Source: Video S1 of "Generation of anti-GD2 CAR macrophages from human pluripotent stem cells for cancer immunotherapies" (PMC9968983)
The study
The authors differentiate human pluripotent stem cells into macrophages in serum- and feeder-free culture, with or without an inserted chimeric antigen receptor (CAR) against the tumour antigen GD2, and test how these cells behave, alone and with tumour cells.

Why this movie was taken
It is part of the basic functional characterisation of the macrophages, before any tumour cells are involved. The cells are unmodified (wild-type, no CAR) macrophages, derived from the H9 line according to the matching figure. Red is Texas Red-conjugated zymosan A BioParticles (S. cerevisiae yeast particles); the macrophages carry no stated fluorescent label and are seen in the grey transmitted-light image. For the matching figure, 20 µl of particles (2 × 10^9 per ml) were added to 4 × 10^5 macrophages in 2 ml medium. Single panel, filmed for about one day; frame interval and scale are not given, and no clock or scale bar is visible in the frames supplied.

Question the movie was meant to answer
Do these macrophages take up yeast particles, and if so, when and in which cells?

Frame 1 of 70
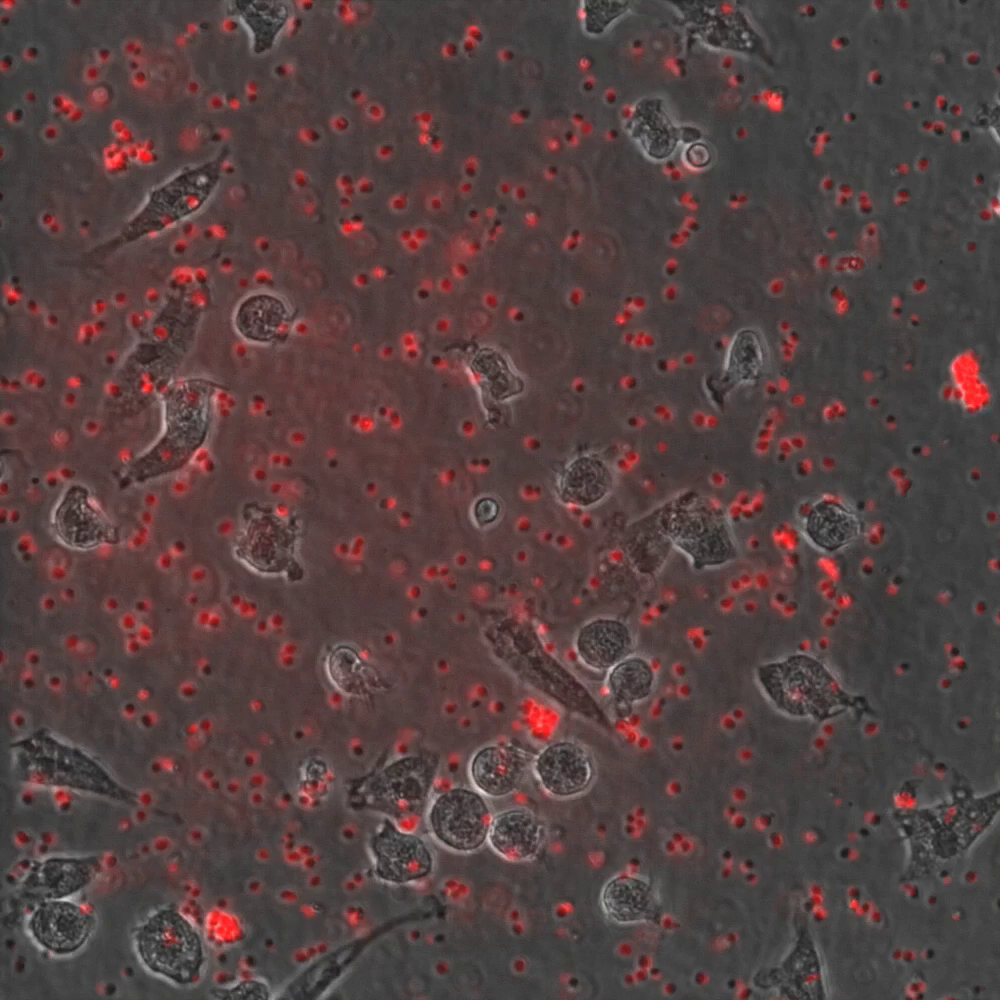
These are macrophages grown from human pluripotent stem cells, unmodified and facing only yeast-wall particles, so the movie probes their innate appetite rather than any CAR. Zymosan is rich in β-glucan and mannan. In other macrophages, Dectin-1, often with TLR2 and complement or mannose receptors, recognises it; actin then pushes membrane around the particle, sealing it into a phagosome that fuses with lysosomes. Texas Red marks where the particles are. It does not by itself distinguish a bound particle from an engulfed one, or report digestion.

The encounter has barely begun. By the matching figure's recipe, each macrophage would have about 100 particles available, and most still lie free between cells, singly, in small groups or in a few large clumps. The macrophages are mixed in state: some are round and apparently weakly spread, including a cluster of neighbours, while others are elongated or flattened with ruffled edges and tapering tails, shapes that suggest adhesion and crawling. Most cell bodies hold little zymosan signal, but several overlap one or a few particles, so contact and perhaps early uptake have started. One frame cannot settle which are inside, especially as the fluorescence sits slightly offset from the particles' dark bodies. Particles that travel with a moving cell would point to capture.

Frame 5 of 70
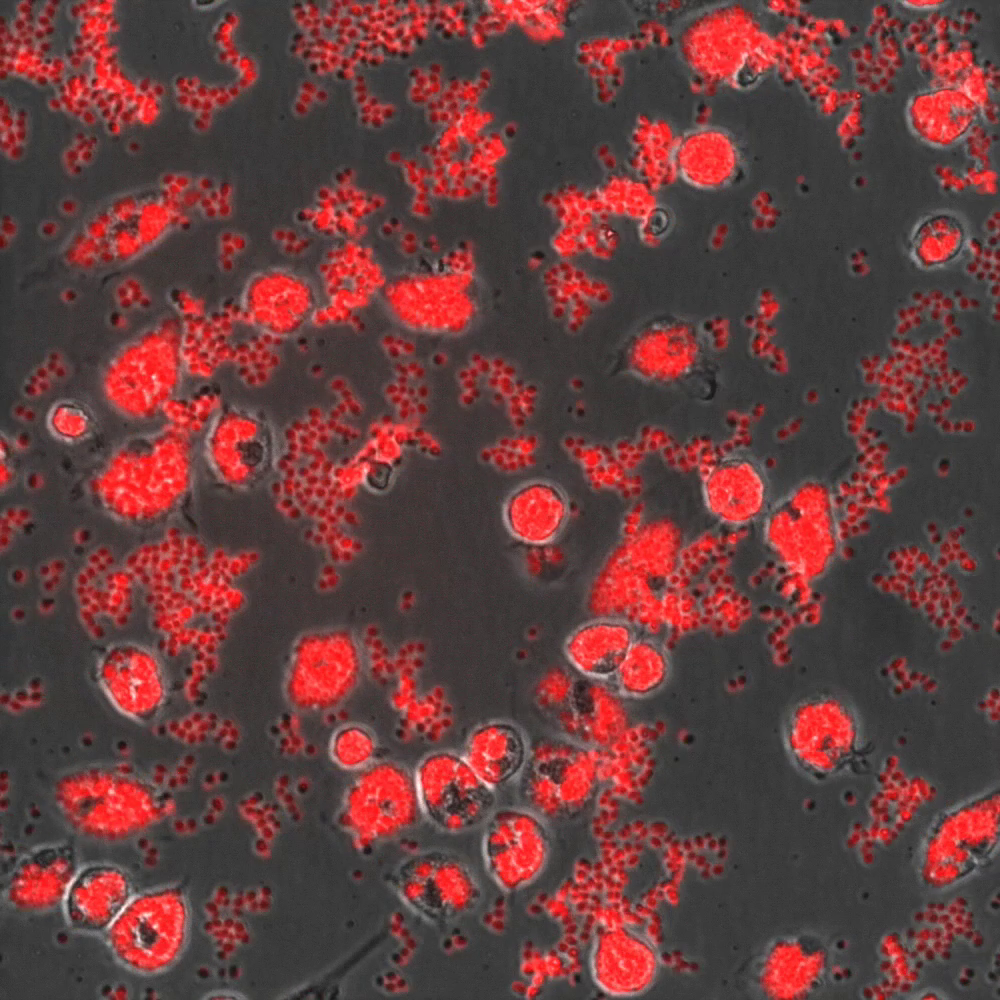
The macrophages have gorged: nearly every recognisable cell body is now packed with zymosan, where most held few particles before. Particles first settled onto the cells' plane, so the sparse opening view understated supply. Some macrophages already held compact clusters while neighbours were nearly empty; most filling followed in one abrupt step, then slowed. Dense signal lies within the cell outlines and often skirts a dark pocket, probably nucleus or unfilled cytoplasm, which favours engulfment over surface binding alone. Its brightness beyond that of free particles probably reflects stacking in phagosomes, not digestion.

Many elongated cells are now rounder and bulkier, consistent with membrane and cytoskeleton being committed to holding cargo. Bare ground is widening around them, and leftover particles have gathered into patches; macrophages probably graze nearby and sweep or drag the rest, though particles may also stick to each other. Loads still differ, with some clustered cells only partly filled.

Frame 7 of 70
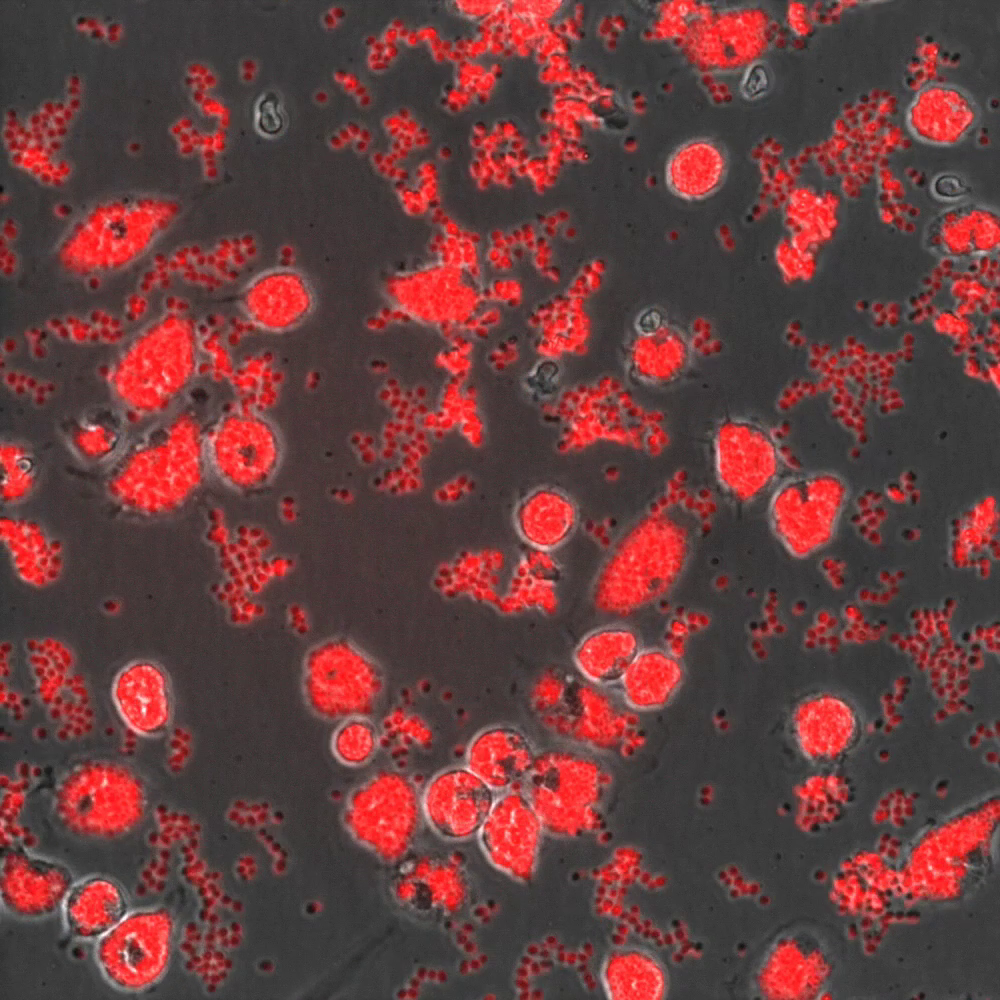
The macrophages are still eating, but now mostly topping up: cells that had kept unfilled pockets are closing them. The partly filled round cell beside the two large neighbours on the left fills progressively until only a small dark spot remains, and the elongated cell above them also fills. In the lower cluster, one cell fills further while its neighbours keep sizeable gaps, so appetite or access still differs. Near-uniform brightness hides any further gain in the fullest cells.

One large macrophage loses the loose patch lying against its flank and ends as a smooth, packed spindle; it probably ate much of it, though some could have drifted off. Other patches break up and shift far more than the loaded cells do, so clearings around cells cannot all be credited to grazing. Nor is rounding universal: one round cell turns angular with fine projections, suggesting that heavily loaded macrophages can still remodel their cytoskeleton.

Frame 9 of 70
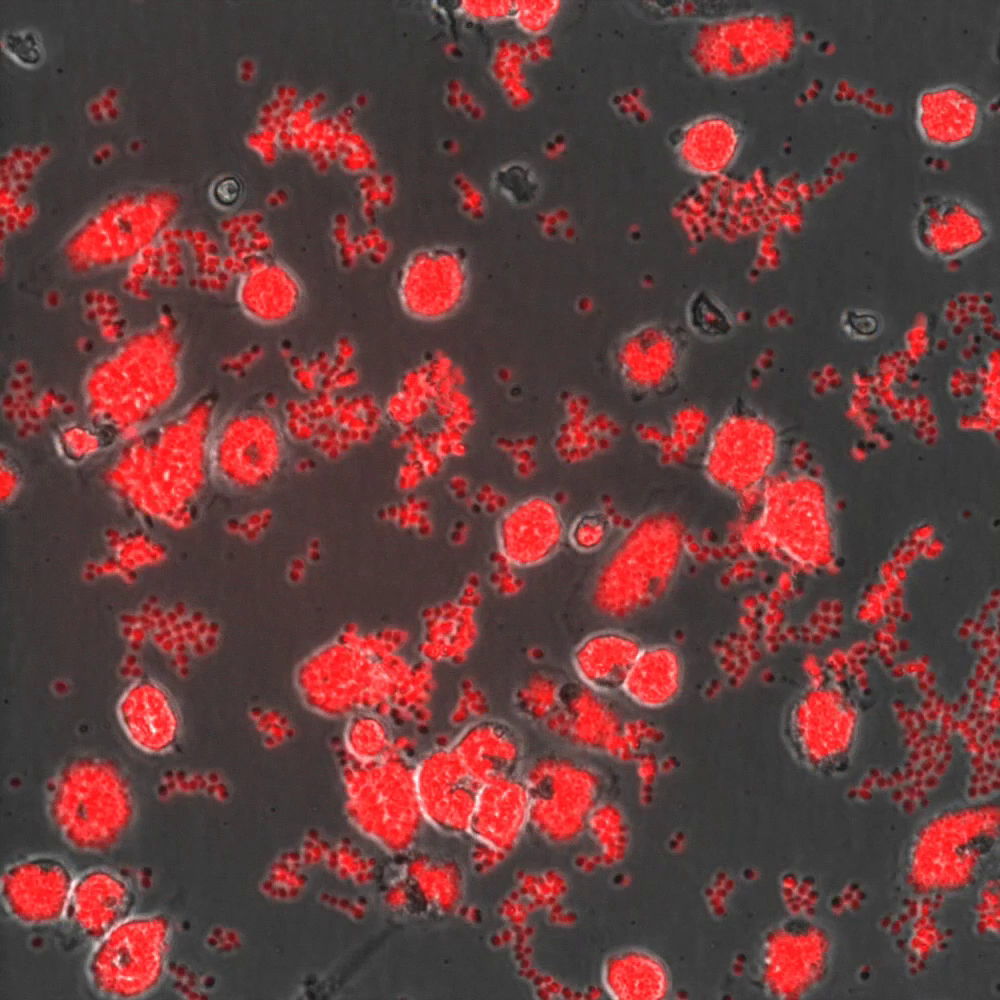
The laggard macrophages are catching up, so their earlier gaps look more like delayed uptake than a lasting refusal to eat. In the lower cluster, the round cell with the broad pocket fills until mainly a thin dark arc remains, while its upper neighbour gains zymosan too. Two cells of the lower-left trio also become fuller.

Heavily loaded cells stay mechanically active. The clustered cells press into flatter contacts, and the two large cells on the left briefly abut before separating, the lower one drawing out a pointed end. On the right, the notched cell fills in and spreads angularly toward its neighbour, which probably reflects actin-driven remodelling. Elsewhere the cell that had loose particles around it rounds up free of them, while a patch settles against another full cell. Contact there does not prove capture, since free patches keep drifting and regrouping. The small, mobile refractile bodies remain mostly empty and are probably dead cells or fragments, not slow eaters.

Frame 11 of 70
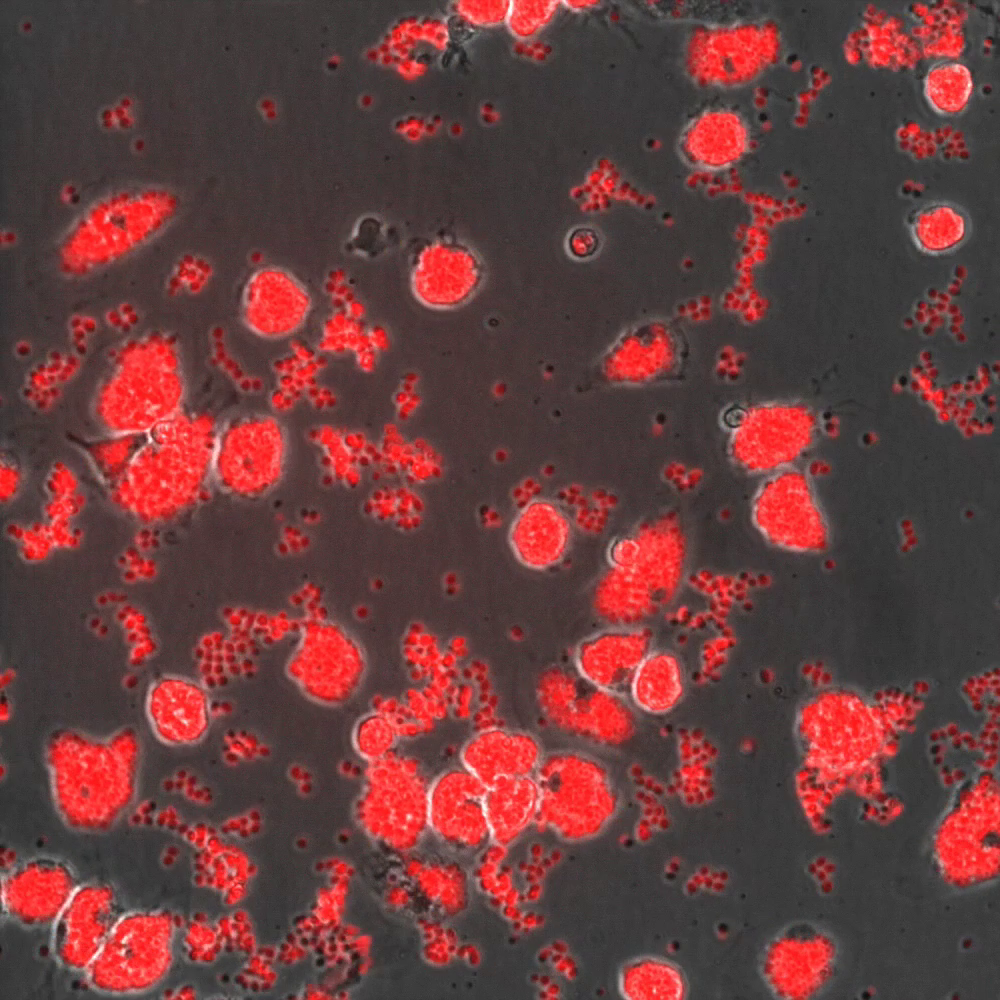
Most of the partly filled macrophages are closing their last gaps, so ongoing change is now more in shape and contacts than in load. In the lower cluster, the top cell loses its gap as it flattens over its neighbours, and the cell on the right side fills most of its pocket. A ragged cell near the right edge becomes smooth and packed. Two cells lag: one right of centre keeps a dark pocket yet spreads into a triangle with fine tails, and the granular cell beneath the lower cluster still holds only scattered zymosan.

Patches meet full cells and vanish within a frame: one left the round cell above centre no larger, so drift explains this better than a big meal. By contrast, the lower-right cell reaches a patch with fine projections, then is bulkier with particles clinging, which favours active capture.

The small, zymosan-bearing round cell beside the large left pair spreads into a tapered wedge, so not every small refractile body is dead. Others settle on loaded macrophages; this could be early efferocytosis, clearance of dying cells, but mere overlap is possible.

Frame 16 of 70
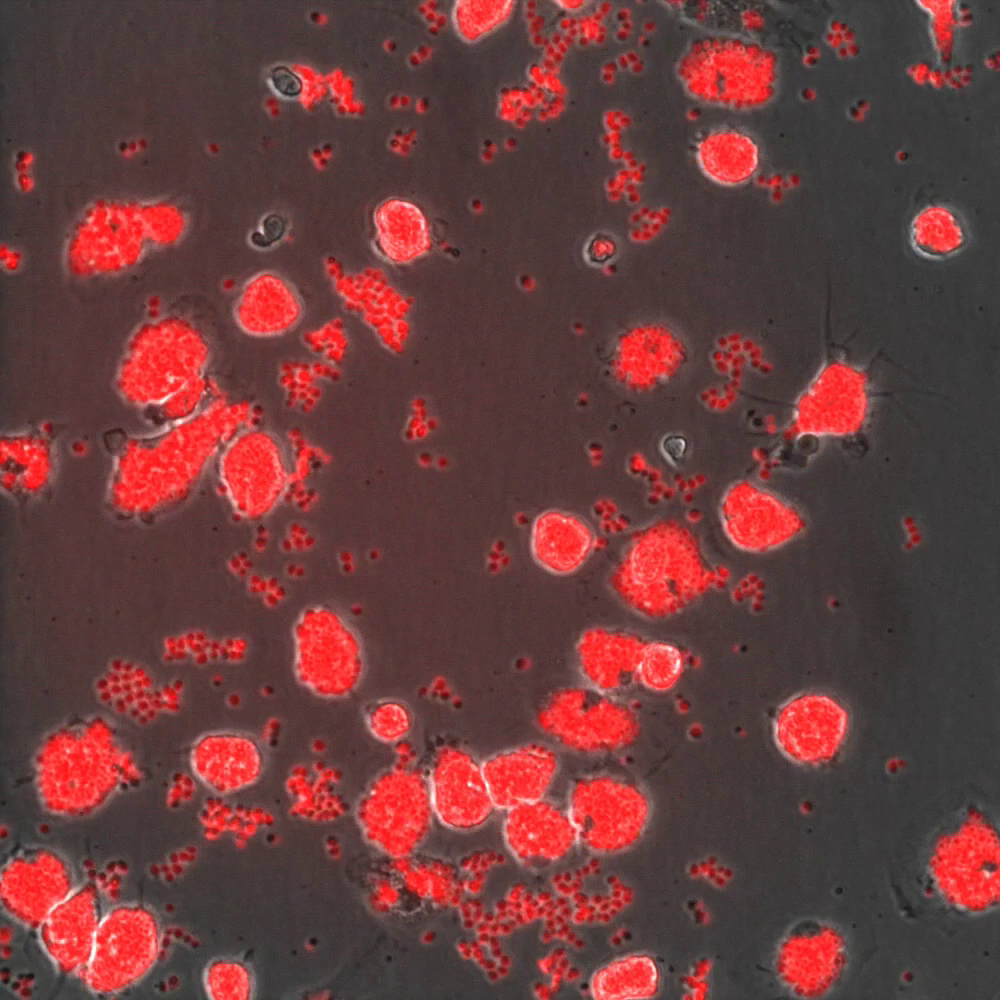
The macrophages keep clearing particles even though most already look full: loose zymosan covers about 40% less of the ground by the end of this interval. Two cells show where some of it probably goes. The lower-right macrophage loses its clinging particles and rounds up smooth, yet its zymosan-filled area stays about a third larger than before it met the patch, which supports capture. The elongated cell on the left touches a chain of particles; one frame later the chain is gone and the cell bears a dense lobe, its filled area up by about half and staying up. It probably packed the chain into the lobe, though a second loaded cell arriving would look similar.

The triangular cell right of centre pulls in its tails, loses most of its dark pocket and ends round and packed. A loose patch touched it but reappeared beside it, so some of this filling may be cargo crowding together as the thin edges retract.

The right-hand pair separates; the upper cell bears long fine fibres, probably filopodia or retraction fibres, so a heavy load has not stopped adhesion or crawling.

A small zymosan-bearing round cell stays over the large central macrophage, and a shrinking refractile cell overlaps its neighbour. Both could be efferocytosis or cells lying over one another.

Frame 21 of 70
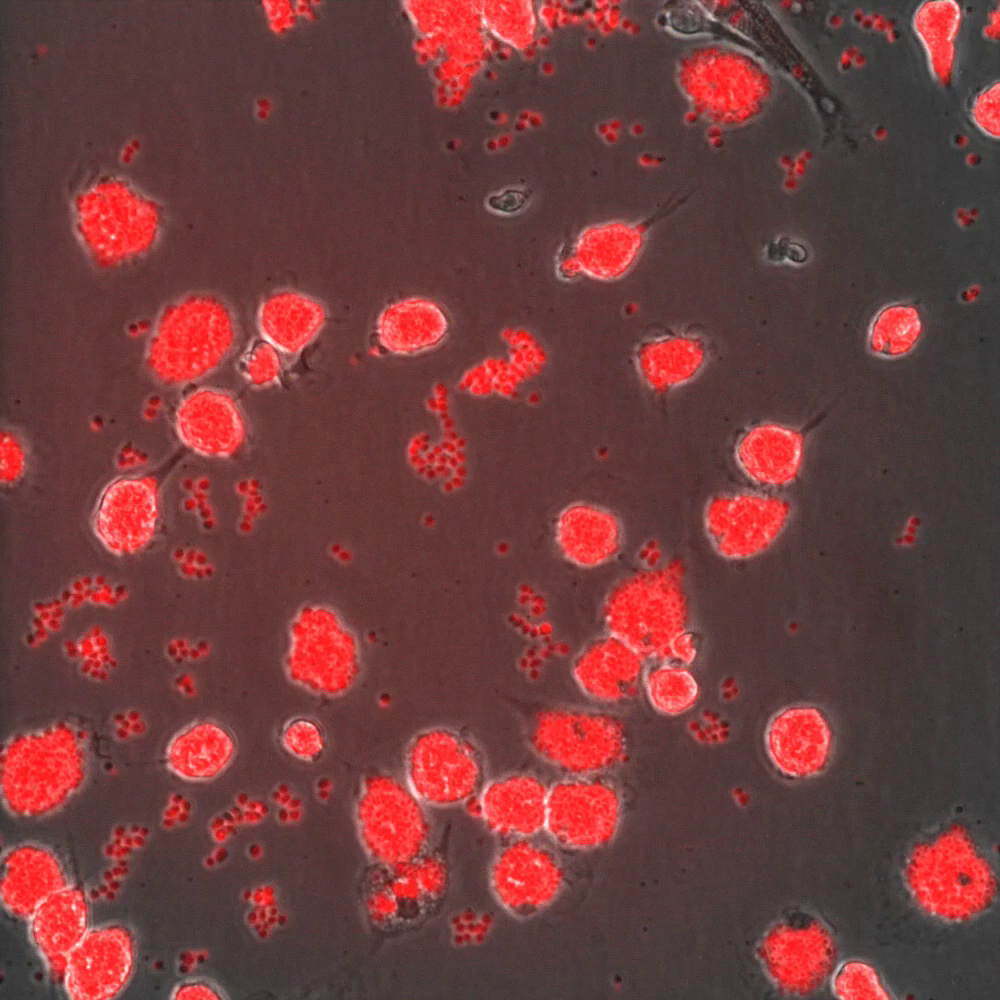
The loaded macrophages crawl and probe one another while loose zymosan thins by roughly another third; slow grazing and drift could both contribute. The left-hand cell with the dense lobe folds it against its body; the boundary between them shows as a line, then disappears, leaving one larger round cell. That fits captured cargo being drawn in, but overlap or fusion with another loaded cell is possible.

The upper round cell travels about two cell widths, trailing fine fibres, and reaches a small zymosan-bearing body at its leading end. The lower-left spindle shortens into a ball tethered to its neighbour by a thick process, probably as its rear or edges contract.

A small round cell by the large left macrophage touches two other macrophages in turn and stays outside them. The small round cell on the large central macrophage slips off it, and the refractile body that overlapped the neighbour now lies beside it. All this weakens the efferocytosis reading: contact is common, engulfment unproven.

Uptake is not universal. The granular cell beneath the lower cluster still holds only scattered zymosan, and a long, flat cell extending in at the top carries just a few discrete particles; it may be a poorly phagocytic macrophage or another cell type. The large patch below the cluster disappears within a few frames without nearby cells enlarging, so drift probably removed most of it.

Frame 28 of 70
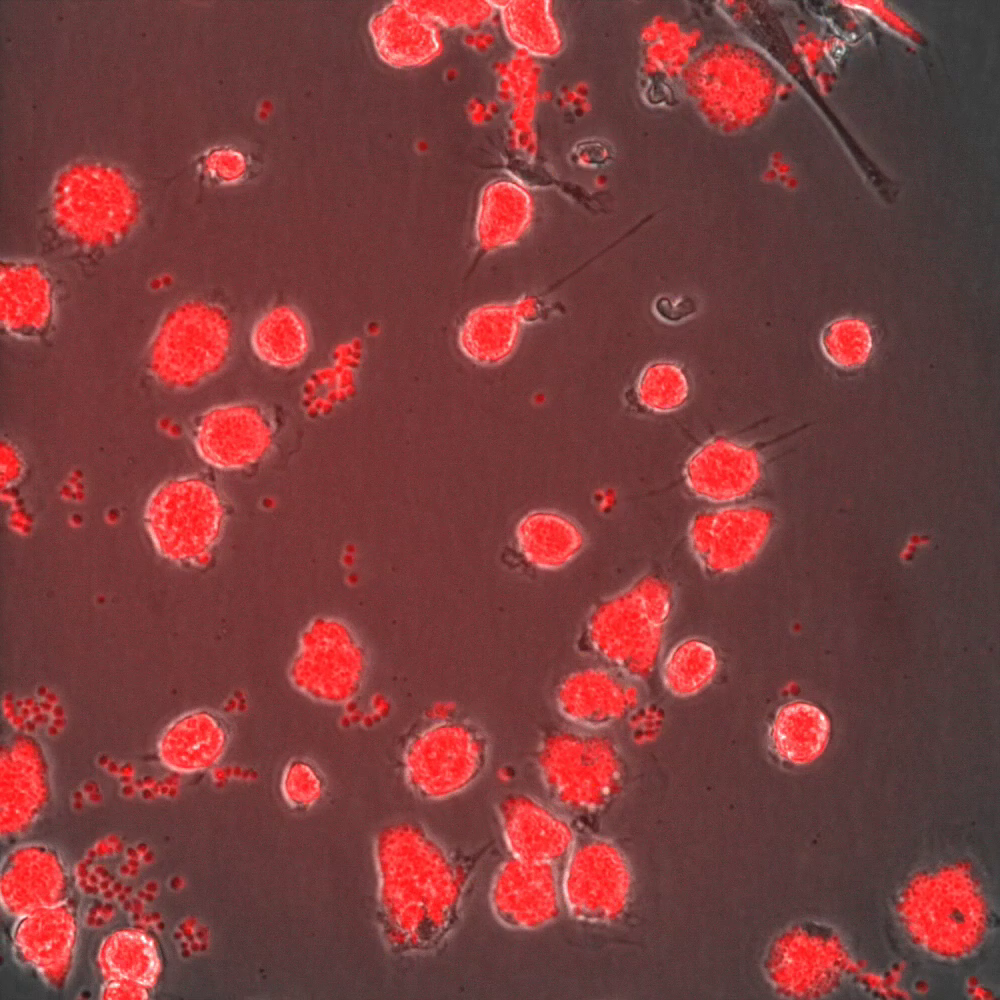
The macrophages look saturated, yet loose zymosan falls by about a third again, so quiet grazing may continue alongside drift. What can be seen is mostly crawling and shape change. The upper tailed cell moves on while its long fibre stays anchored behind and stretches, which fits a retraction fibre on a still-adherent rear. The small zymosan-bearing body it met at its front now rides at the base of that tail, so the cell has crawled past it and is dragging it. The small round cell beside the large left macrophage apparently leaves its neighbours and crawls away with fine projections, so it is more likely a live cell than a fragment.

The compact cell right of centre elongates, spreads into a spiky form with a dark pocket, then rounds up and hides it again, so pocket closure can reflect cargo crowding rather than uptake.

The small zymosan-bearing round cell beside the large central macrophage climbs onto it, comes off with fine projections, and climbs back over it. Such passage to and fro fits a live cell crawling over its neighbour better than efferocytosis. The granular, sparsely loaded cell merges into its full neighbour's profile; overlap, engulfment and fusion all fit. The long, flat cell at the top extends further, still carrying only a few particles, so motility alone does not guarantee uptake.

